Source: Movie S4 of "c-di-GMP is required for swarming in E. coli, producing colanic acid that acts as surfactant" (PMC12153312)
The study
The authors grow E. coli on semi-solid swarm agar (0.5% Eiken agar) and ask how the signalling molecule c-di-GMP, extracellular polysaccharides and added glucose relate to movement of the bacteria over the surface.

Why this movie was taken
It is one of a pair comparing wild-type cells on swarm plates with and without glucose. This file is the plate with the standard 0.5% glucose; Movie S3 is the counterpart with no added glucose. The strain is wild-type MG1655, viewed at the edge of the swarm after 4 h at 30 °C, under a cover glass, by phase contrast with a 40x objective. There is no fluorescent marker, and there is a single panel. Methods give 10 frames per second for up to 30 s; the supplement describes Movie S1 as real time and says conditions here were the same. No clock is printed. The scale bar reads 100 pixel; the Methods give a 120 × 120 µm field at 1,004 × 997 pixels, but this file has a different frame size, so its scale in µm is unsure.

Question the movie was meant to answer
What do wild-type cells at the swarm edge do on a plate with 0.5% glucose, for comparison with a plate without it?

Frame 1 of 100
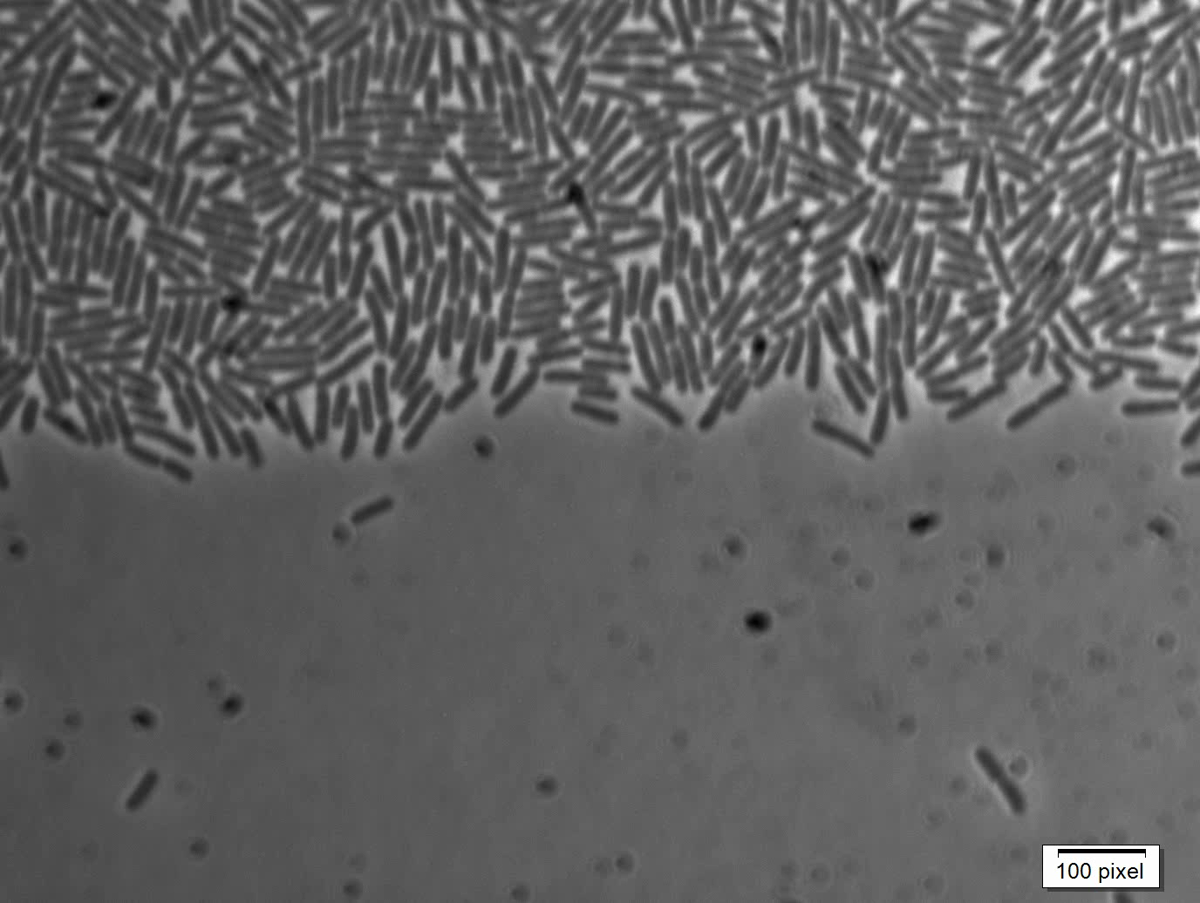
The wild-type cells form a crowded, apparently single-layered sheet that ends at a ragged front on open agar. *E. coli* K-12 normally swarms by rotating several flagella per cell, bundled to push the rod through a thin film of liquid drawn from the agar; neighbours move together as rafts and swirls, and the front advances when cells, growth and liquid carry it outward. The flagella and the film are too thin to resolve here.

In other work, high c-di-GMP slows the flagellar motor through YcgR and favours secretion of adhesive polysaccharides. Glucose could feed growth and polysaccharide production, or draw water osmotically, yet it also lowers cAMP, which flagellar gene expression depends on. The movie therefore asks whether cells on glucose swim, jam or stick at the edge.

At this moment the rods lie side by side in small patches of differing orientation, with narrow gaps between them, as expected for stiff cells at high density. Most are short, and some show a mid-cell constriction, consistent with ongoing division. Edge cells point both outward and along the boundary, and only a few lone rods lie ahead, perhaps left behind or escaped. One still frame cannot tell a motile swarm from a stationary one, so motility remains open.

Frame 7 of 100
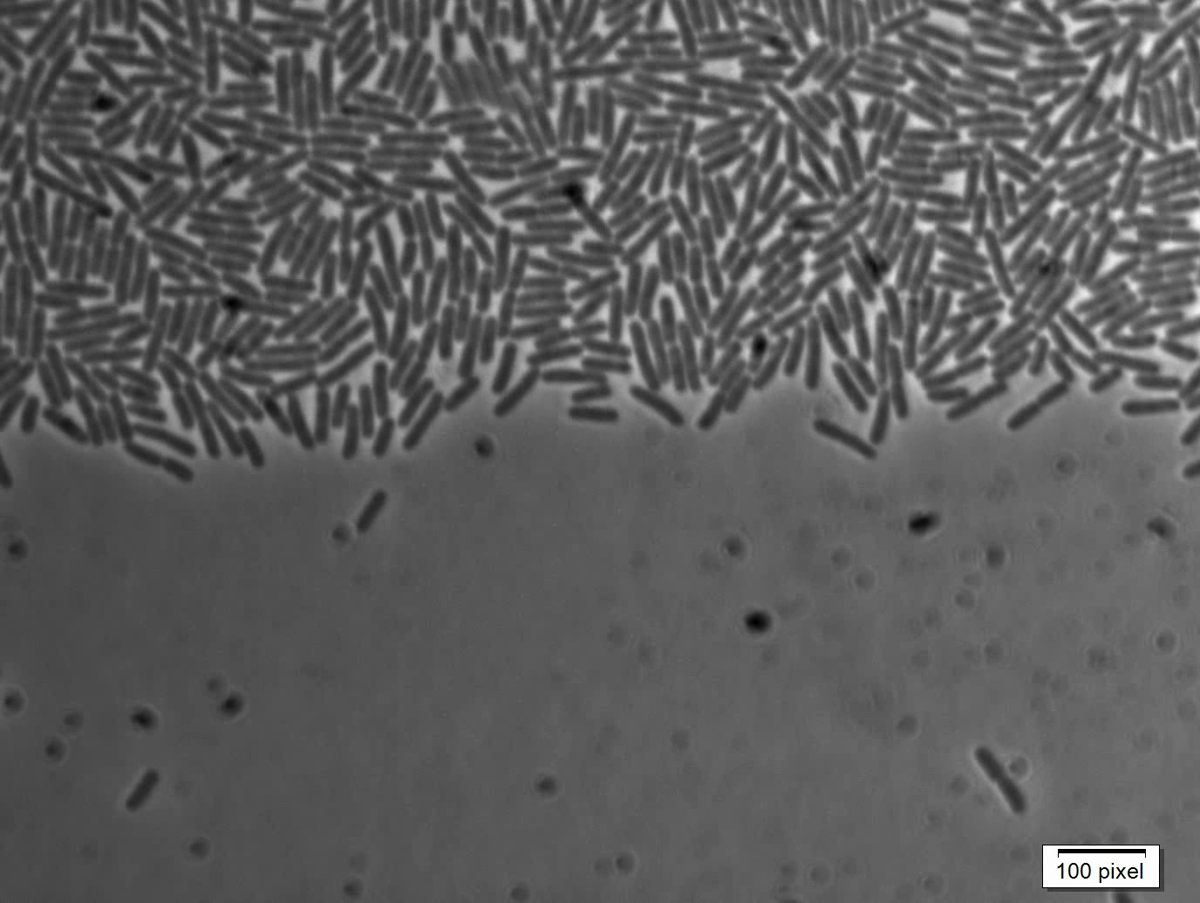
The swarm is motile, but in a layered way: rods a few cell lengths behind the front reshuffle, while most cells along the margin hold their places. Over about 0.6 s, if the stated 10 frames per second applies, inner patches break up and re-form with new orientations and gaps open and close between them. Growth and division are far too slow for this, so flagellar propulsion, with neighbours pushing one another, is the likely driver; bulk liquid flow should carry cells in a common direction rather than reshuffle them locally.

The outermost row keeps almost the same outline, apart from a rod or two swivelling slightly, and the front does not advance. Probably the liquid thins there, so surface tension and friction pin the cells, though adhesion by polysaccharide is also possible.

Just ahead, one isolated rod is almost still for 0.3 s, then turns by nearly 30° about its middle within 0.2 s and stops, without travelling; the other two stay still. Flagellar torque on a trapped cell that suddenly gives way could explain such a burst, but its flagella are unseen.

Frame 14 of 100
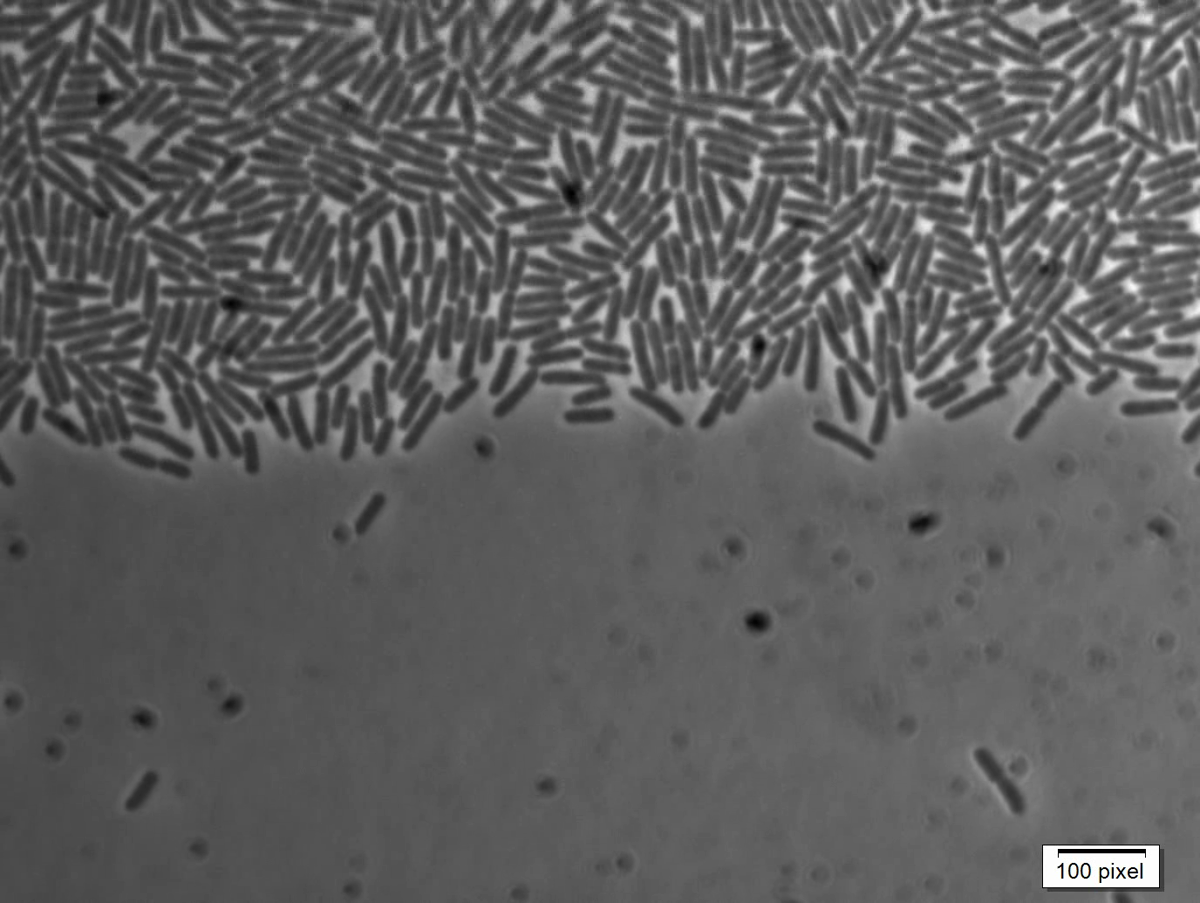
The swarm keeps its two-layer behaviour: deeper cells keep swimming while a quiet band behind the front stays packed. Over about 0.7 s, rods farther in change neighbours in small rafts. A liquid-filled gap opens between diverging rods and then closes as others slide in, while side-by-side stacks dissolve and re-form at new angles. These differing local movements still favour flagellar thrust, steered by collisions, over bulk flow.

The quiet band is several cells deep in places, not just the outermost row, since many stacks near the margin keep the same members. Cells there are probably held by crowding and a thinning liquid film, with polysaccharide adhesion still possible. Yet a few edge rods pivot by about 10–25° without leaving, so these at least are not rigidly glued along their length; their own flagella or nudging neighbours could turn them.

The nearest isolated rod now turns only a few degrees, so its earlier rotation was not sustained. The front does not advance.

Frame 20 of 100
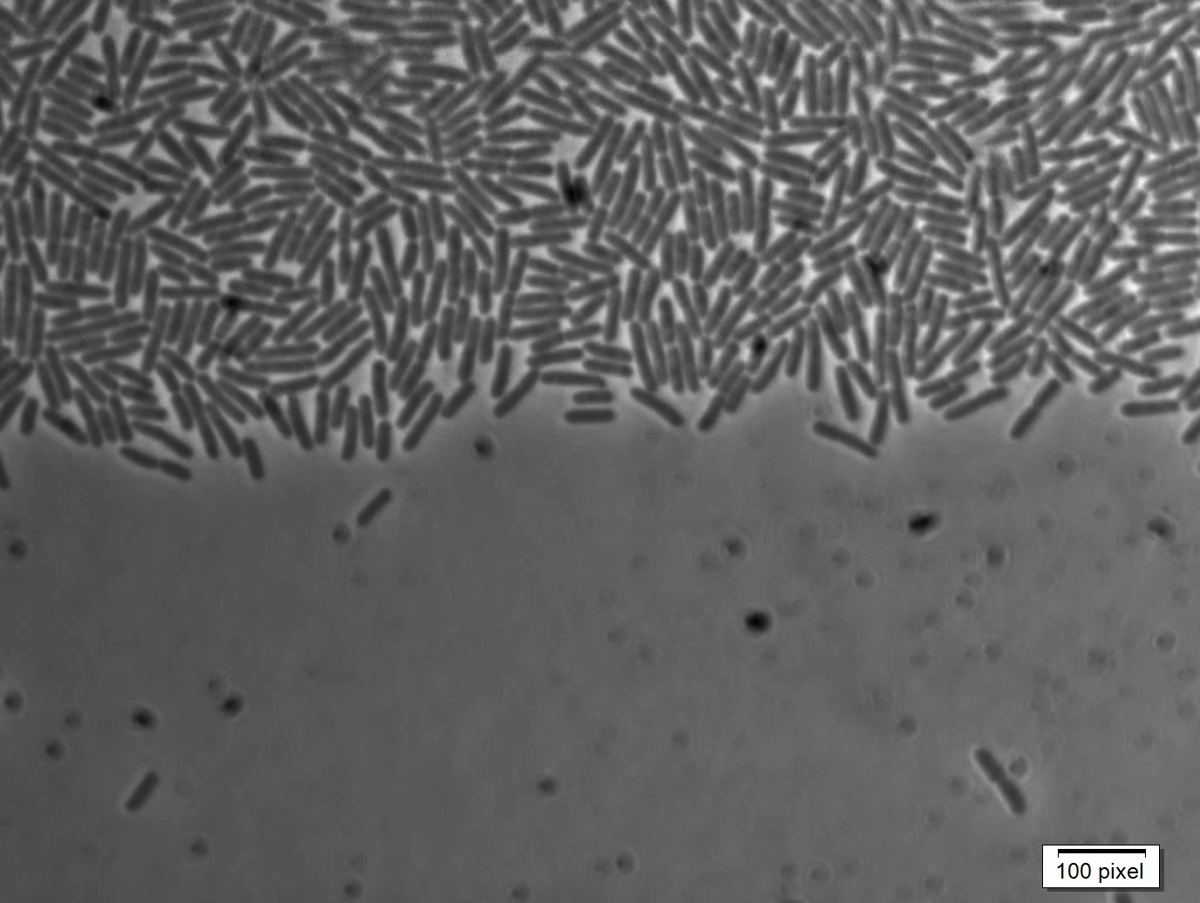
The boundary between swimming and held cells persists, but exchange across it is slight. Over about 0.6 s, cells deeper in the sheet swap neighbours: an upright stack gives way to slanted and sideways rods, and elsewhere parallel rods fan out around a small gap. A few rods there look smeared, probably from moving fast during the exposure, though overlap is possible. Nearer the front, most rods keep the same neighbours, so the push from swimmers behind seems to be lost within a few cell lengths, probably through friction and crowding in thinning liquid.

One edge rod tilts by roughly 10–15° and slips outward by a fraction of its length, yet the front as a whole does not advance. The nearest isolated rod, still until late in the interval, swings back by about 10° toward its starting angle and shifts slightly toward the sheet, so its rotation is intermittent and can go either way. With no neighbour to push it, its own flagella are a likely cause, although drifting liquid could also turn it. Polysaccharide adhesion remains untested.

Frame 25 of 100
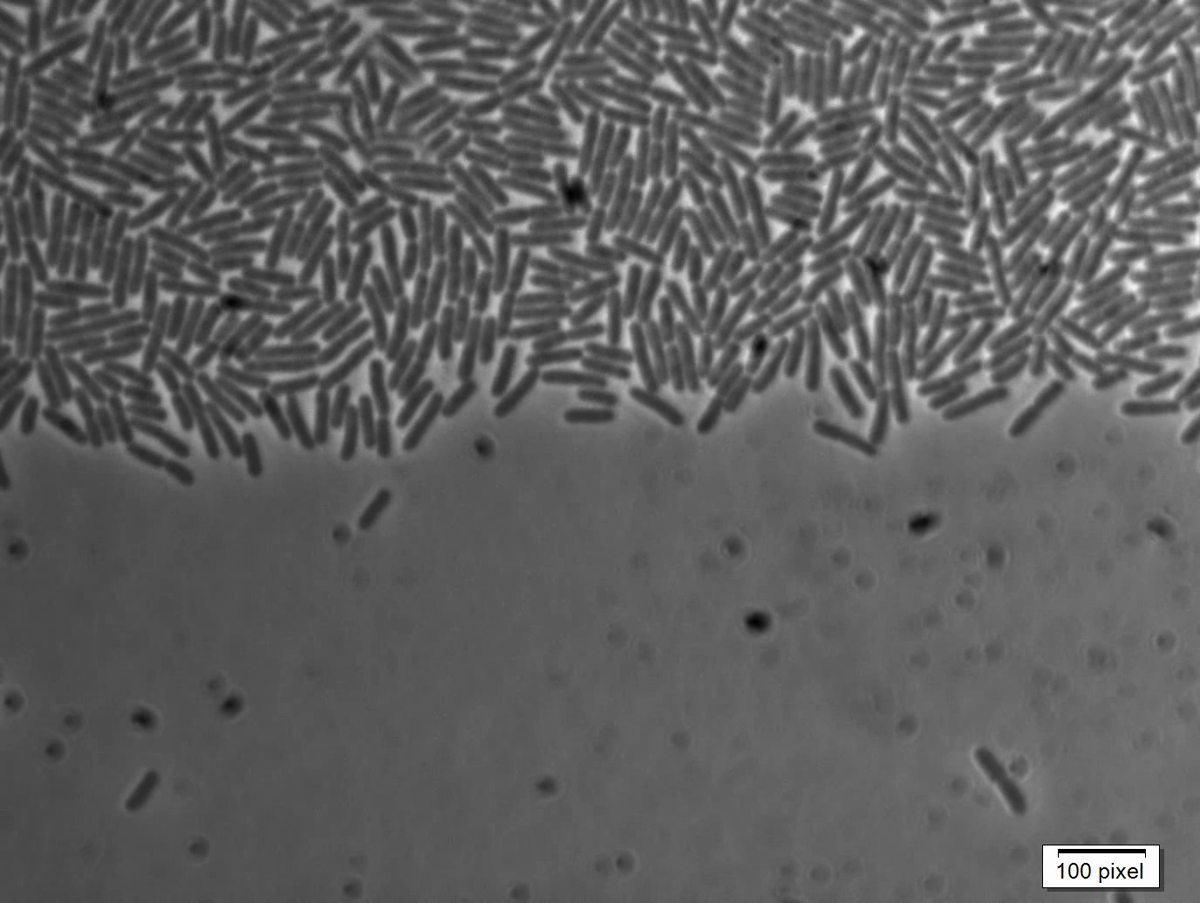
Swimming cells deeper in the sheet keep filling the liquid spaces that their own movements open, so the gaps are short-lived rather than fixed defects in the packing. Over about 0.5 s, the fan of rods noted earlier collapses into slanted and sideways patches. Several gaps close as neighbours slide or swing in, and upright rods pack in beside one of them. Probably each rod's flagella push it until a collision turns it, and close contact then aligns it with the rods alongside.

Nearer the front, most stacks keep their members, and the margin does not advance. One edge rod swivels progressively by about 15–20° while staying at its site, so this margin cell still has rotational freedom but does not escape. This suits confinement by a thin film or by neighbours better than rigid gluing along its length, though a single adhesive contact could also allow pivoting. The isolated rods barely change.

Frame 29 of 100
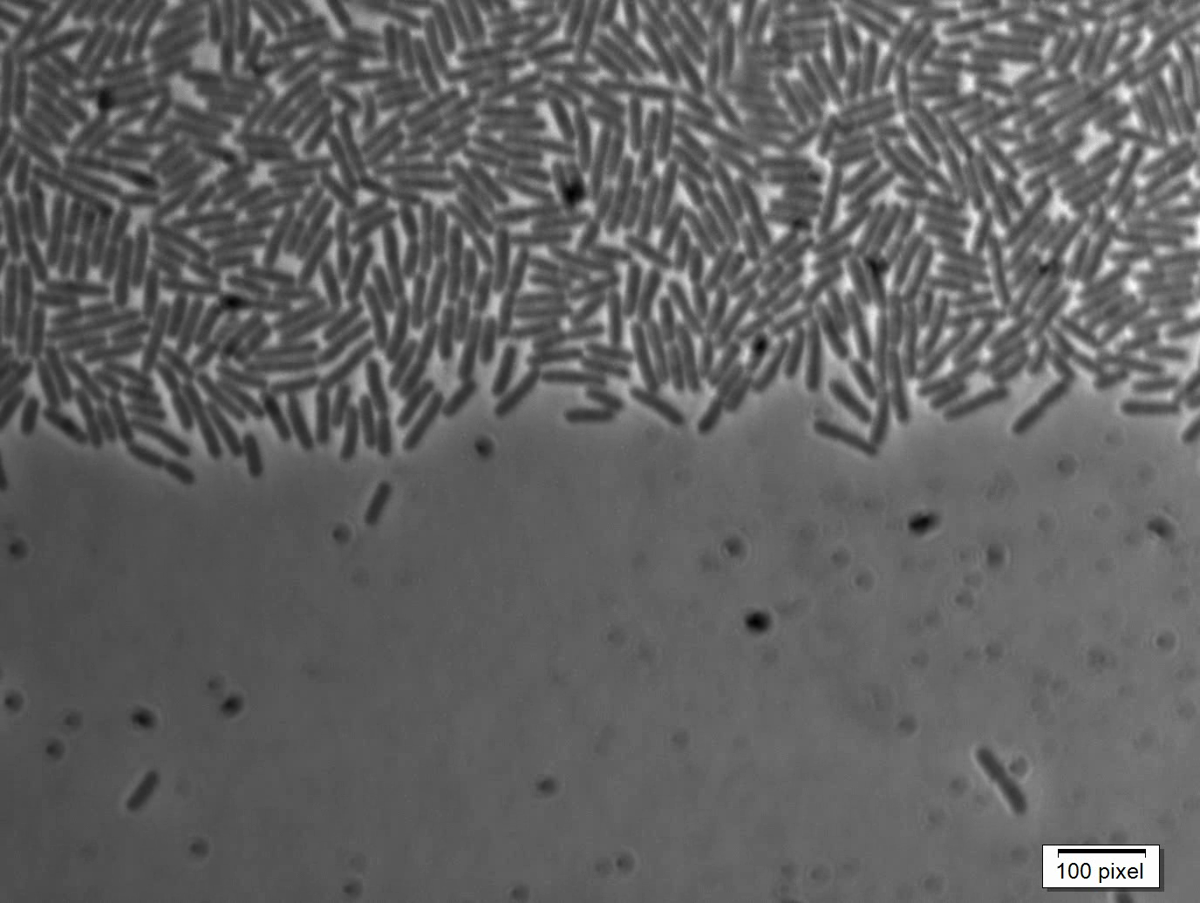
The sheet stays divided into a swimming interior and a held band roughly four or five cell lengths deep. The boundary between them is abrupt along much of the front, spanning about one cell length, but near one end it is gradual and lies deeper. Over about 0.4 s, an upright stack deeper in gives way to slanted rods, a few of them smeared as if moving fast, and new liquid gaps open elsewhere. Just in front of this turnover, a stack of sideways rods keeps its members, as do most stacks nearer the margin. Probably these close-packed rods share the swimmers' push across many contacts and lose it to friction with the agar and thinning liquid.

Holding is still not complete. A margin rod that lay almost parallel to the front tilts by about 20°, and another rotates by 10–15° into the space beside it; both remain in place. The nearest isolated rod turns again by about 10°, with hardly any travel. Rotation without escape fits confinement by the liquid film, but an adhesive contact at one point would look similar. The front does not advance.

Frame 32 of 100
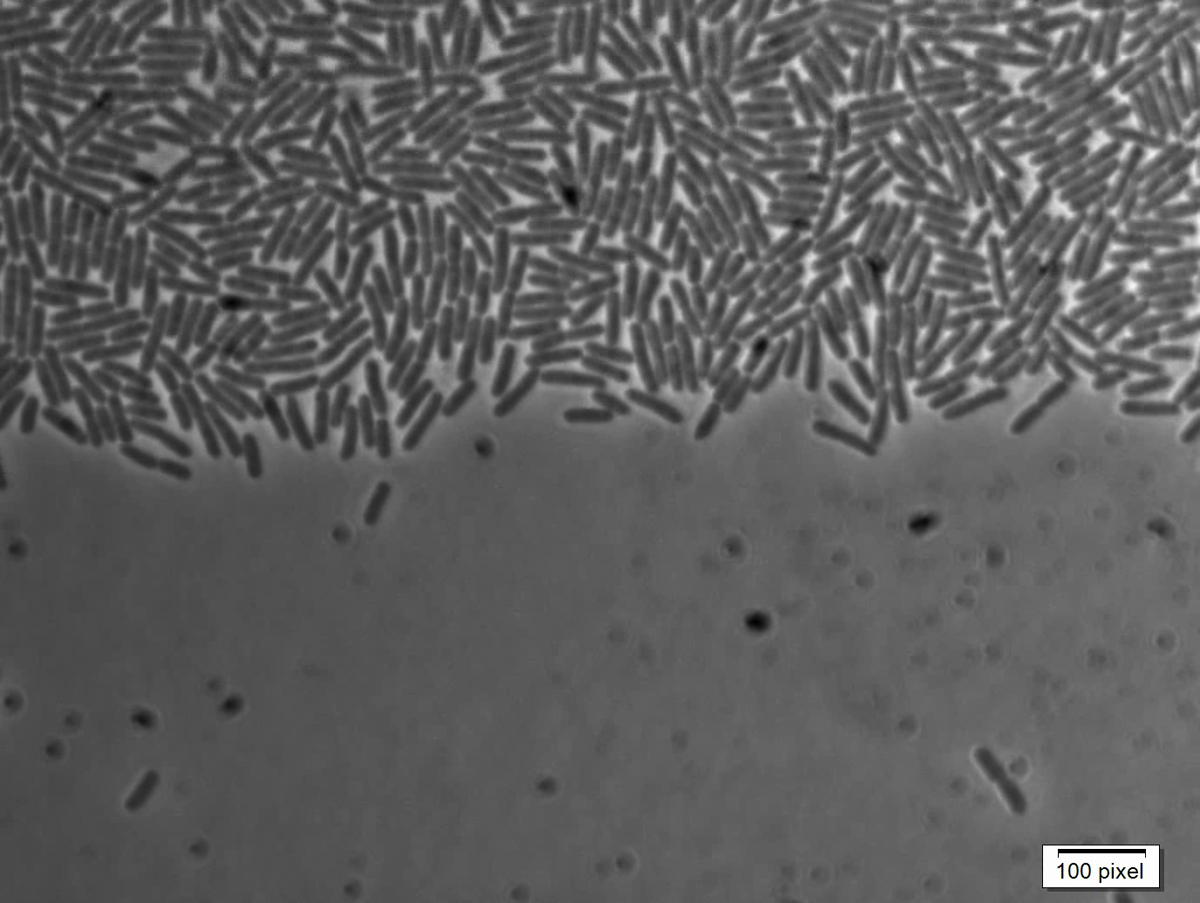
The cells are not divided as evenly into a swimming interior and a held band as I implied earlier. Over about 0.3 s, rods deep in one part of the sheet rearrange: slanted rods are replaced by a sideways stack, two liquid gaps close and another opens nearby. Elsewhere, at a similar distance from the front, a tilted stack keeps its members and angle. Motility here is therefore patchy, probably because a raft yields only when its swimmers push together and open liquid lies beside it.

The boundary also leaks a little. Some three or four cell lengths behind the margin, a gap in the band shrinks as slanted and sideways rods slide together. These cells can still move when space allows, which favours crowding over permanent adhesion, although their own thrust and a neighbour's push look the same here.

Margin rods barely shift, the isolated rods stay put and the front does not advance.

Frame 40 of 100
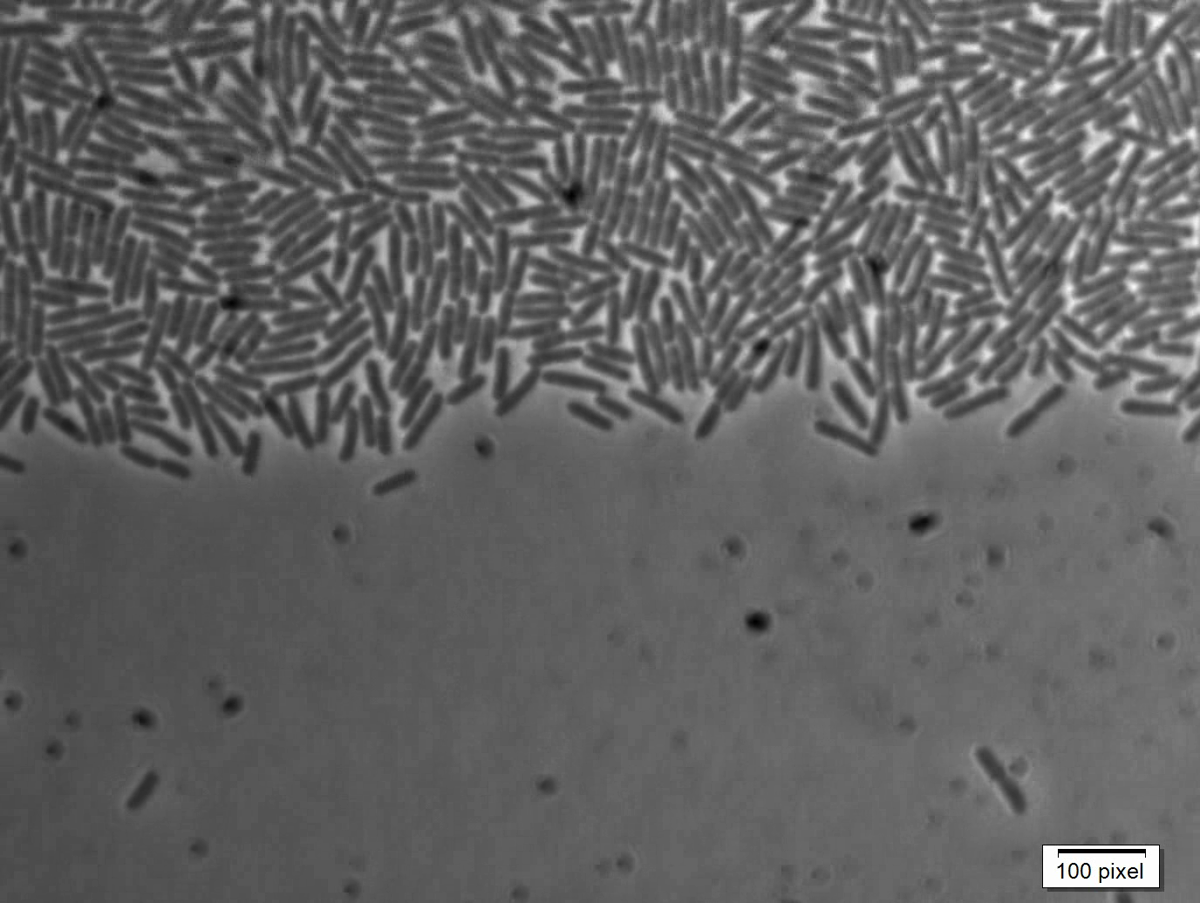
The lone rod just ahead of the front turns in bursts. Over about 0.8 s it swings by roughly 45°, in two quick steps separated by a pause, and its centre shifts about half a cell length toward the sheet. That is more travel than in earlier notes, and it weakens the case for attachment at one fixed point. Probably its flagella work against friction until a thin film or loose contact gives way, but this is a guess. The other two lone rods stay put, so broad liquid drift is an unlikely cause.

Margin rods show the same stick-and-release behaviour: one lying along the front tilts by about 25° early in the interval and then holds its new angle, and another pivots by nearly 20° in place.

Deeper in, swimmers open a liquid gap beside a stack of upright rods, then fill it within a few tenths of a second. Another upright raft forms farther back, so alignment is rebuilt as fast as it is lost. Most near-margin stacks keep their members, and the front does not advance.

